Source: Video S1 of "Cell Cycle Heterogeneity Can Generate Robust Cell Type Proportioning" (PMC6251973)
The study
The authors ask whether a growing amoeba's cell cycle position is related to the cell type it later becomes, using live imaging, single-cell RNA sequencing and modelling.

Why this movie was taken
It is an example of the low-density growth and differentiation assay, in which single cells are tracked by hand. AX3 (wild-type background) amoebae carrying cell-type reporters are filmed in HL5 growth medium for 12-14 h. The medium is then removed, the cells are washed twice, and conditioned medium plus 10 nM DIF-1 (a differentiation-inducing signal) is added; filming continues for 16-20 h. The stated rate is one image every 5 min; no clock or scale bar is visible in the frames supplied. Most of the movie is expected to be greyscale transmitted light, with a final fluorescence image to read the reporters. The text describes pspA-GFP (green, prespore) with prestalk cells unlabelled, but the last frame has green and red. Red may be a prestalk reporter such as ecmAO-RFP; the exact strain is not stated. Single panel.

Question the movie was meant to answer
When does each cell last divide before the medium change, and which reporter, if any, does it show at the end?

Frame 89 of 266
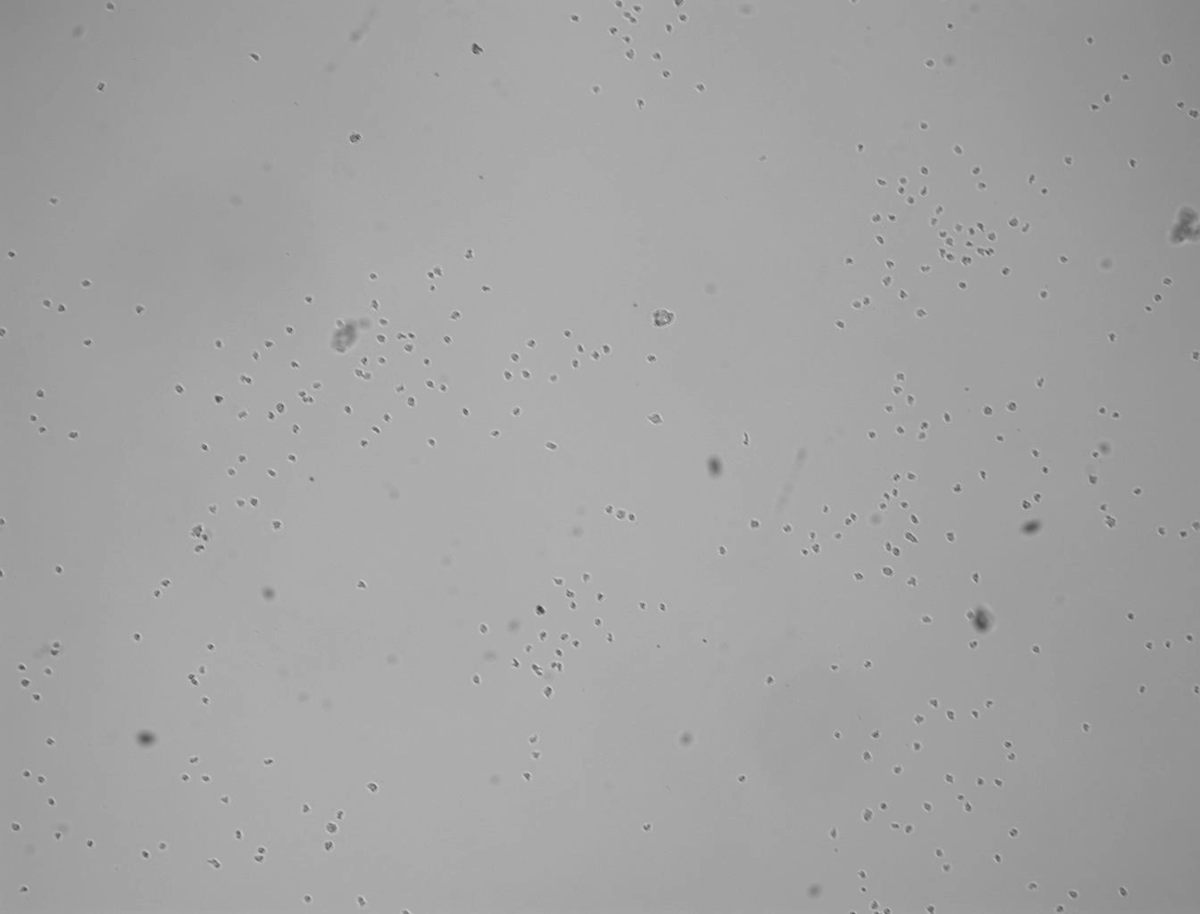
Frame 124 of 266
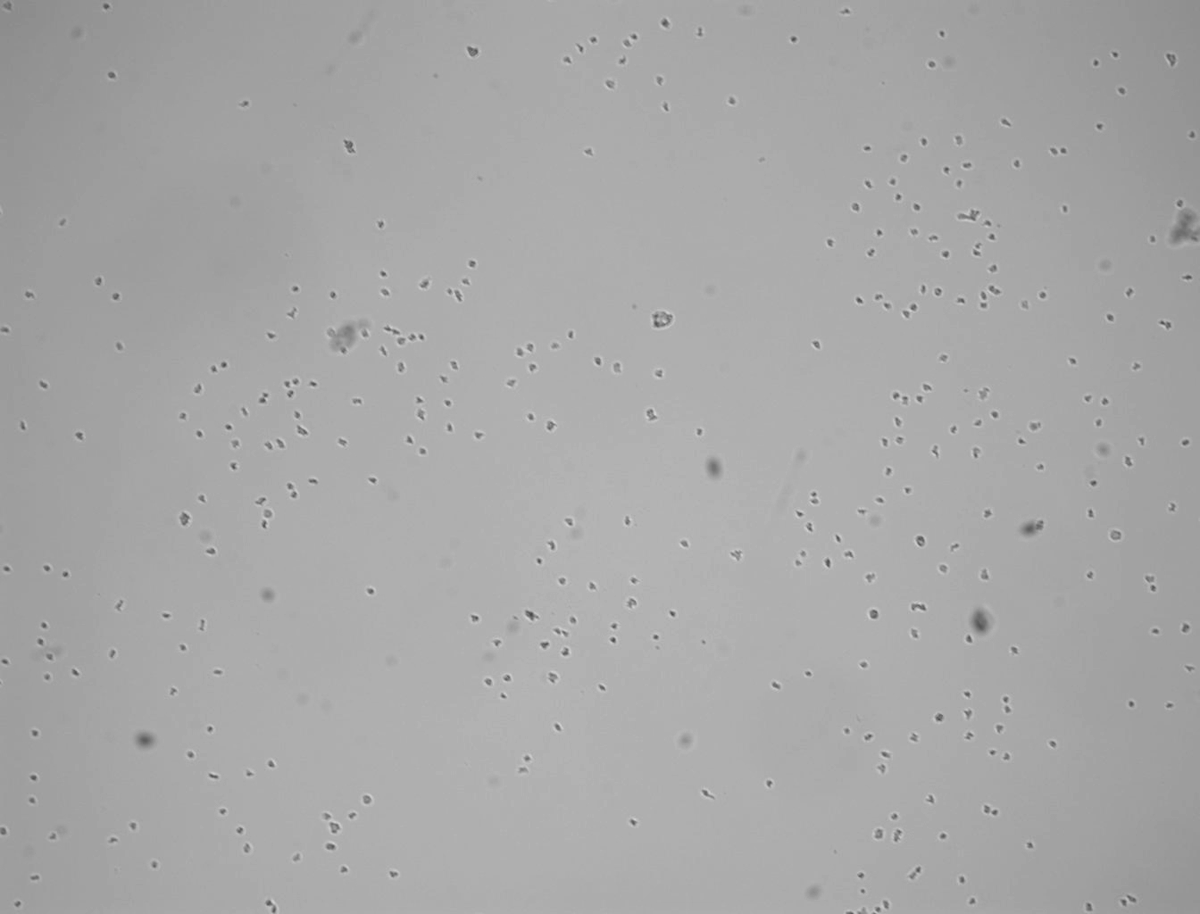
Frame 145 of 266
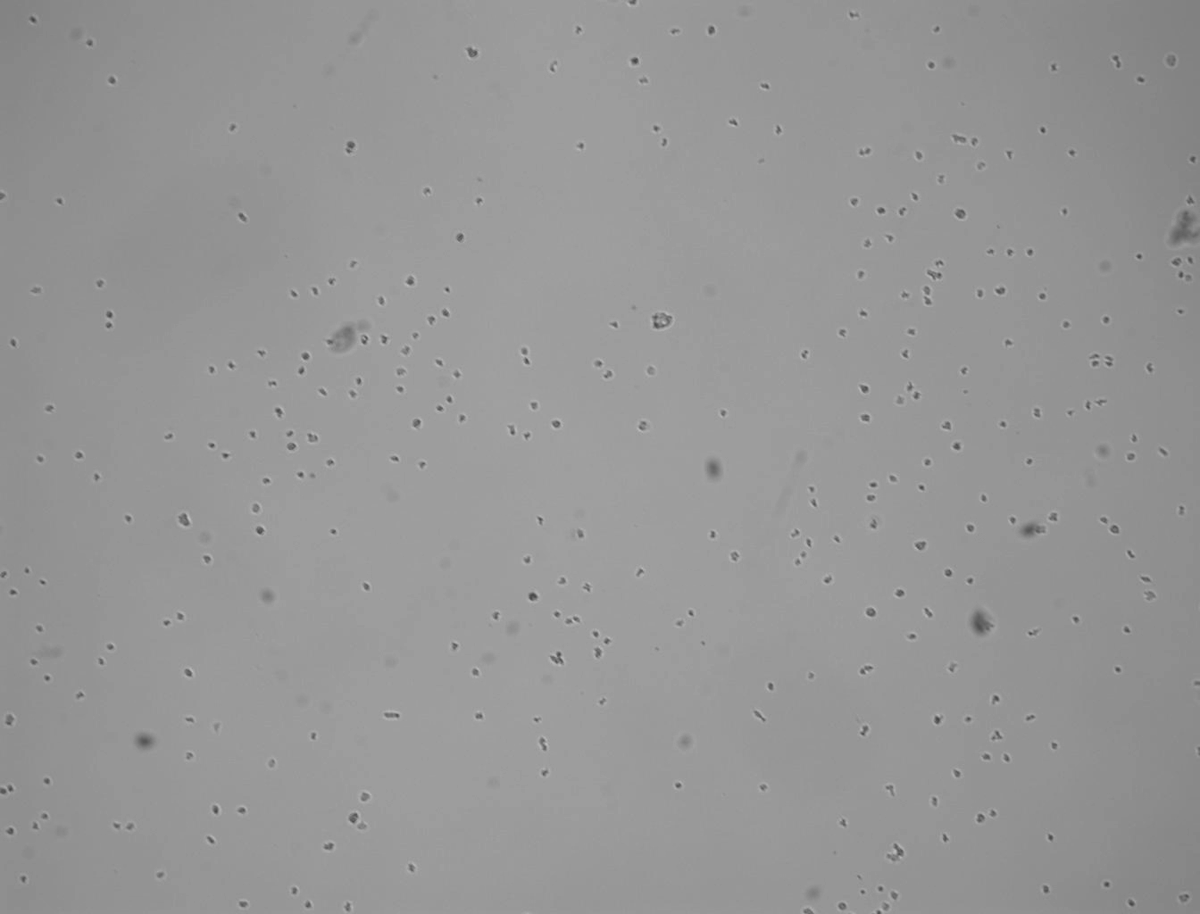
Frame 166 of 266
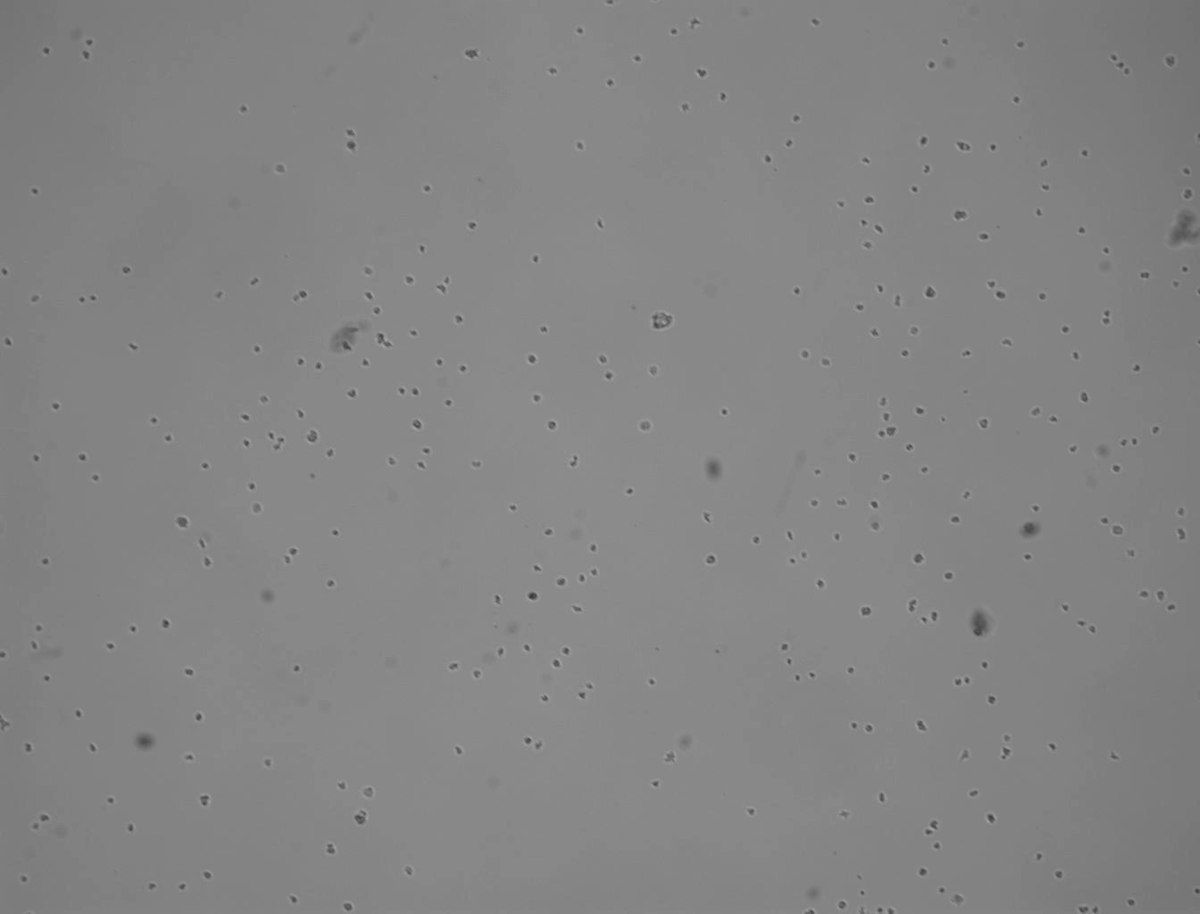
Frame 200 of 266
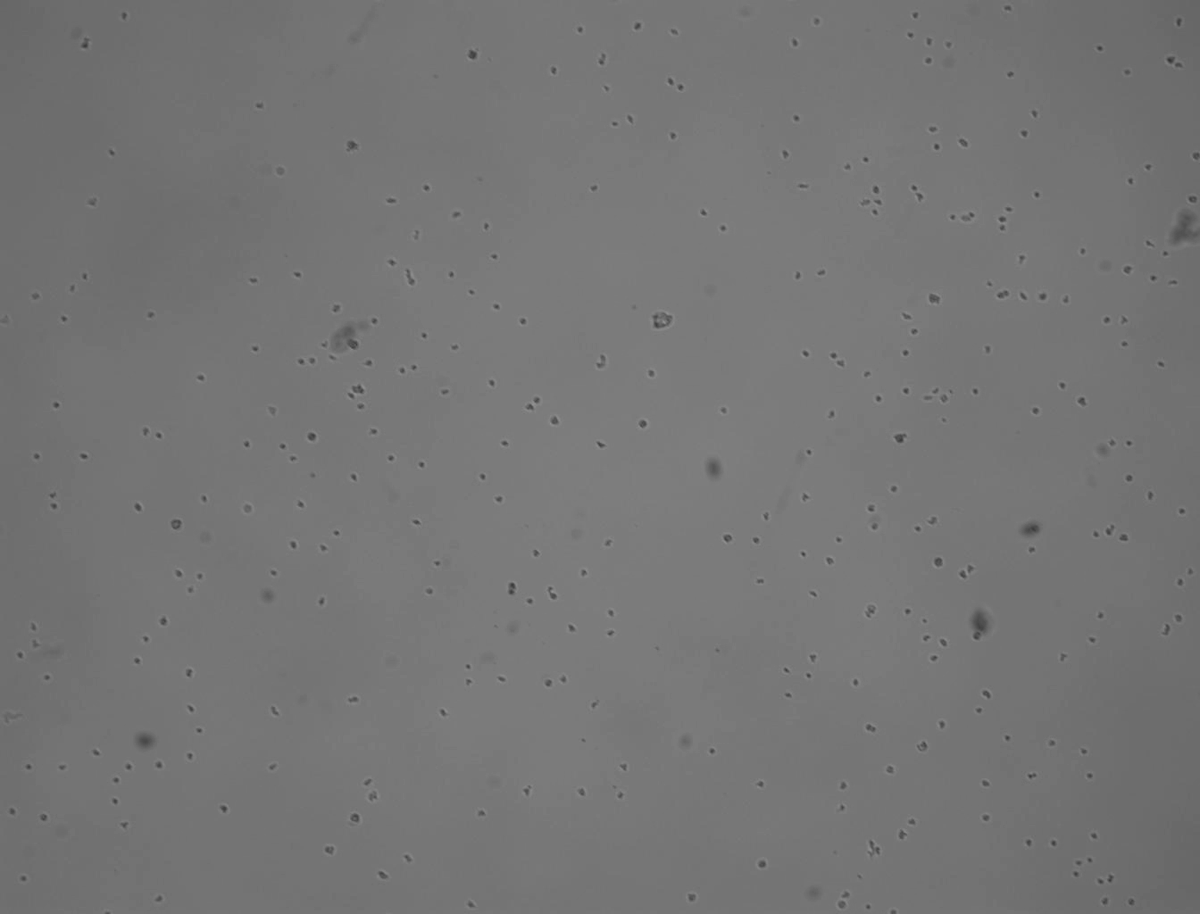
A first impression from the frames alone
Starved cells meet in pairs and become single compact dark bodies that last for hours. Seen: two crawling cells meet and are replaced within a few frames by one darker, larger body. Separate bodies fall by about 13% between frames 124 and 166, then partly recover. Known: starved Dictyostelium cells become adhesive, and giant cells that engulf neighbours form in the sexual (macrocyst) pathway, although a single mating type would not be expected to do this efficiently. Inference: tight stacking is simplest, but engulfment or fusion would look the same in transmitted light. If contents mix, one body carries two division histories and perhaps two fate tendencies. The delay of about 5 h after the disturbance suggests a developmentally timed property.

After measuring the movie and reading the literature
Starving amoebae join into tight pairs, some reopening
A few hours into starvation, slime-mould amoebae that meet often pull into one tight dark blob; 8 of 32 followed blobs clearly came apart again into cells, so temporary tight sticking is the likeliest reading, but one cell swallowing another is untested in the rest.

The first reader saw something real. Hours after the likely medium change, amoebae that had been meeting and parting start to draw into single compact, dark bodies. Two clear cases form right of centre between frames 146 and 152. I removed repeated frames, tracked all bodies and counted joins that stayed compact and kept the added darkness. There were 4 in 60 unique frames of early growth and about 32 in 55 unique frames between frames 121 and 180; the rate then fell to 1 in frames 221-255. Close contacts were commoner in growth. The paper's growth-only movie gave 0 strict of 6 candidates, at another magnification and without a positive control.

What the bodies are is less certain, because nothing marks membranes. Their total darkness is 90% of the two cells together, in 76% of the area. Stacking, engulfment and fusion would all do this. I therefore looked at what became of each one. Eighteen of 32 lost the added darkness; in 8, two cells clearly come apart, and in the other 10 crowding makes it unclear. Four of 32 were still single at the last frame. Run backwards, the same detector finds growth divisions (25 before frame 71), almost nothing in frames 71-120, then 14 openings in 151-180 and 11 in 181-220. Openings follow joins, though not matched one-to-one, and late divisions could contribute.

The final image helps only partly. Red and green spots lie close together more often than chance: 8 of 21 red spots within 6 px, against 0.1 expected. Several pairs are visibly side by side, but five are too close to exclude mixing or co-expression. None of the four persistent bodies tests mixing.

Reversible tight adhesion is the best reading, at about 75%. It fits published agglutination at 3 h of starvation and EDTA-resistant agglutination at 6 h (PMC3316131). The delay is uncertain: debris and the count plateau put the medium change near frame 70, but cells and focus also shift near frame 116, just before the rise. Engulfment in bodies not seen to reopen remains open; fusion is unlikely, not refuted.

The paper does not mention this; Figure 2A shows touching two-colour bodies, and Figures 2D and 3D plot only fates. An inference, not tested: joining and reopening could swap identities in hand tracking. This is one movie, so the claim covers these 32 bodies only.

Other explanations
1. Engulfment or cell-in-cell without fusion: about 15% as the explanation of a substantial minority. For: 4 of 32 bodies stay single for 94-132 unique frames. Against: no engulfed cell visible at this resolution; 8 of 32 release moving cells. Test needed: membrane-labelled z-stacks; cannot be run here.
2. Cytoplasmic fusion: about 5%. For: not excluded in non-reopening bodies; yellow spot at (968,215) and 5 of 21 red spots with green at about 3 px or less. Against: reopening; several red-green pairs are displaced in differing directions; of the 4 bodies persisting to the end, 2 are green only, 1 has no clear signal, and 1 is green beside a separate red neighbour. These four do not test mixing, because a pair of like cells would look the same.
3. Focus, segmentation or frame-repeat artefact: about 5%. For: peak darkness jumps from 0.25 to 0.30 near frame 117, just before the peak. Against: joins are seen directly, stop without refocusing, and openings follow.
4. Trigger by a disturbance near frames 113-117 rather than a developmental clock: about 25% for the timing only. For: displacement jumps to 4.25 px at frame 116 and joins rise soon after. Against: new debris and the count plateau point to about frame 70. The persistent-debris test did not decide it.

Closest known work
PMC3316131 (opened, passages read): starved AX2 cells agglutinate at 3 h, EDTA-resistantly at 6 h; csA and DdCAD1 discussed. Same: cell-cell adhesion within hours of starvation. Left as new: individually followed, compact joins at low density in conditioned medium plus DIF-1, their rise and fall, and 8 of 32 clearly reopening.
PMC3296296 (opened, passages read): sexual and ZYG1-driven fusion; D. discoideum described as heterothallic. Differs: no fusion shown here.
PMC3547869 (search opening only): collective oscillation of cell contacts in starved cells.
PMC5505699, PMC5601622 (not opened): entosis in human cells.
Nothing closer was found in 9 title-and-abstract searches, which is not proof of absence.

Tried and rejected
Repeated frames removed before tracking. Growth-phase candidates inspected: mostly loose transient clusters, one persistent exception. Global registration shift as the cause of two colours rejected: 265-266 shift is zero and offsets differ in direction. Dating the medium change by persistent debris failed, since slow cells contaminate it. Withdrawn from my first draft: 'none shows mixed contents', 'many reopen', 19 of 32, a 2-6 px range for all colour offsets (they run 1.3-10 px), and a 17-fold rate per contact, whose exposure was approximate.

